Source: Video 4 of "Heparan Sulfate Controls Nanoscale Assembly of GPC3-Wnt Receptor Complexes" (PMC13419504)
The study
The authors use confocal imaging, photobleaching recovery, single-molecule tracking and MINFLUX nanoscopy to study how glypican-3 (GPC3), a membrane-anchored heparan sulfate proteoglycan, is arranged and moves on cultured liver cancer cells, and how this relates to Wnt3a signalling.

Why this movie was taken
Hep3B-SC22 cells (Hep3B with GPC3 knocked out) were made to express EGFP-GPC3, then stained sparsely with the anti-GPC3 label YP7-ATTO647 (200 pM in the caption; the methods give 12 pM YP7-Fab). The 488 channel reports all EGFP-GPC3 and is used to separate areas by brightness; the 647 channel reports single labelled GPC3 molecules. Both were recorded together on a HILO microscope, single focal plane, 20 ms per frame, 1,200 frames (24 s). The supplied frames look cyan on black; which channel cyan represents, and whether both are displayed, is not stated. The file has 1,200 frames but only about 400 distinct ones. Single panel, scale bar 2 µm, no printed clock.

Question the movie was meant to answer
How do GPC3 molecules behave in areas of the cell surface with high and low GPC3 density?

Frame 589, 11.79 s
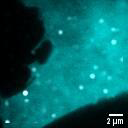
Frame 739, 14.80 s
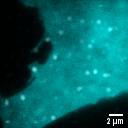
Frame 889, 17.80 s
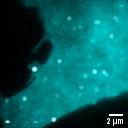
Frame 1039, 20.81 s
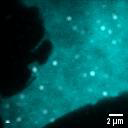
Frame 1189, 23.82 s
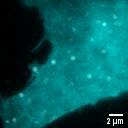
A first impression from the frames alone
One small interior site lights up again and again for about 10 s. Seen: a labelled GPC3 signal sits at one point at 11.65-11.79 s and is very bright at 12.33 s. It is absent at 13.01 s and back at 13.71 s, then elongated or displaced at 14.4-15.1 s. It returns to the same point at 15.8-17.8 s, is absent at 18.5-19.2 s, and is there again at 19.87, 20.57, 21.25 and 21.93 s. Judged by eye, the returns fall within about 0.1-0.2 µm. The notes followed this spot only to 14.8 s. Inference: a held molecule whose dye blinks would explain the pure dark gaps. The elongated, displaced phase followed by a return suggests a molecule that leaves and is recaptured, or a site that catches different molecules. That would be a discrete GPC3 trap (adhesion, endocytic structure, matrix contact, cortex corral) in ordinary membrane, not at an edge.

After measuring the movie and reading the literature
Probably a motionless blinking label, not recapture
A spot on a liver cancer cell that seemed to lose and regain the same surface protein is more likely one or two labels held still and flickering, while a second molecule moves past.

The decisive test, blinking of the same label stuck to glass, cannot be run from these files, and the strict repeat in the HepG2 movie failed: neither of 2 static sites there had separate bouts. The cause below is therefore inferred.

The fixed point itself is real, at one site in one cell. It was lit in 223 of 600 decoded frames within 100 nm. Scatter is 15-35 nm per phase, and in the bright phase the mean squared displacement is flat to 2 s. It began earlier than noted, with single-frame flashes at 8.98, 10.22 and 10.66 s, and came on abruptly at 11.26 s with no entering track seen.

Recapture is not supported. The 'absence' at 13.01 s is one frame; the spot is on in 70 of 75 frames at 11.2-14.2 s. The 'displaced' phase is a second, moving spot, detected together with the site spot in 8 of 9 frames at 14.39-14.71 s, or 5 of 9 at a stricter threshold. It crosses the site near 14.95 s and leaves. That one visitor was not held, too few to say the site cannot capture.

A held, blinking label is the best account, about 70%: one molecule 55%, several fixed dyes 15%. Within this movie 9 of 11 static interior sites, this one included, have two or more bouts, so repeated lighting is ordinary here. One dim off-cell spot went dark for 1.8 s and returned in place.

Several measurements cut the other way. The median position shifts about 50 nm between phases although the field moves less than 3 nm; brightness bias explains some of it. Brightness falls in phases, and pre-onset gaps reach 1.2 s. In simulation, diffusers at D of 0.004 um2/s or below match the count, so only the flat displacement curve excludes them. I therefore raise successive capture to about 15%. EGFP-GPC3 is not enriched there before onset. Whether the label is GPC3 held by the cell or stuck to the substrate is untested.

The paper gives confined and bound GPC3 as population fractions, not this site (Fig. 5; Fig. S3). Its tracking closes gaps of two frames, so such a label may count as several bound tracks (inference). Nearest known is transient arrest of the GPI-anchored proteins PrP and Thy1 (PMC5691105); sticking of Atto 647N is also known (PMC3774629). Only a single ordinary example is left as new.

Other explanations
1. Successive capture of different molecules at one spot, about 15%. For: amplitude phases, 50 nm shift without field drift, pre-onset flashes. Against: no entry or exit track seen in the inspected frames; the one molecule seen crossing was not held (1 of 1); no EGFP excess before onset (local residual 0.52 vs 0.88 around it).
2. Repeated binding of free label, about 8%. For: single-frame flashes and sudden onset. Against: cells washed four times.
3. Held molecule that itself moves about 50 nm, about 5%. For: the shift; MSD rises to 0.0047 um2 at 2 s in the 15.3-18 s phase. Against: flat MSD in the bright phase.
4. Departure and recapture of one molecule, about 2%. For: brightness falls at 14.18-14.35 s just before the mover appears, and at 14.47 s only the mover is detected. Against: coexistence in 8 of 9 frames; the mover appears about 0.7 um away, and a faint spot lay about 1.1 um to the left at 14.22-14.26 s.
5. Free diffusion with blinking: at D=0.01-0.08 um2/s the densest simulated point had 36-112 detections against 223. At D=0.0005-0.004 counts alone do NOT exclude it (170-429); its expected MSD at 2 s (0.004-0.032 um2) exceeds the 0.0014 measured at 11.2-14.3 s.
6. Duplicate or spliced frames: none seen among decoded frames.

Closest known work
PMC5691105 (opened, passages) is nearest: the GPI-anchored proteins PrP and Thy1 show repeated transient immobilisation for a few seconds within a few to tens of nm. Same: GPI-anchored protein, seconds, tens of nm. Different: there arrest occurs inside moving tracks; here no arrival or release is seen.
PMC3774629 (opened, passages): Atto 647N conjugates stick non-specifically and give immobile spots in live-cell tracking. Same: dye family and immobile spots. Different: affibody on EGFR, no repeat lighting at one site.
PMC7536177 and PMC3520911 (not opened, abstract openings): blinking makes one molecule counted repeatedly.
No paper on repeated capture of a glypican at one site came up. What is left as new: only this one example in a GPC3 movie, with no new mechanism.

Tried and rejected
Departure and recapture: contradicted by two spots at once in 8 of 9 frames (5 of 9 at the higher threshold). Field drift as cause of the position shift: under 3 nm, rejected. Free diffusion: rejected by counts at D of 0.01 or more; for slower D only by MSD. EGFP enrichment: none found, in a compressed movie. Isolated strong flashes: 23 in the movie, two at this site; (58,86), (21,98) and (65,90) also flash twice, so this is not unique. Replication of multi-bout static sites in media-2: failed, 0 of 2. Off-cell control: one usable dim spot.

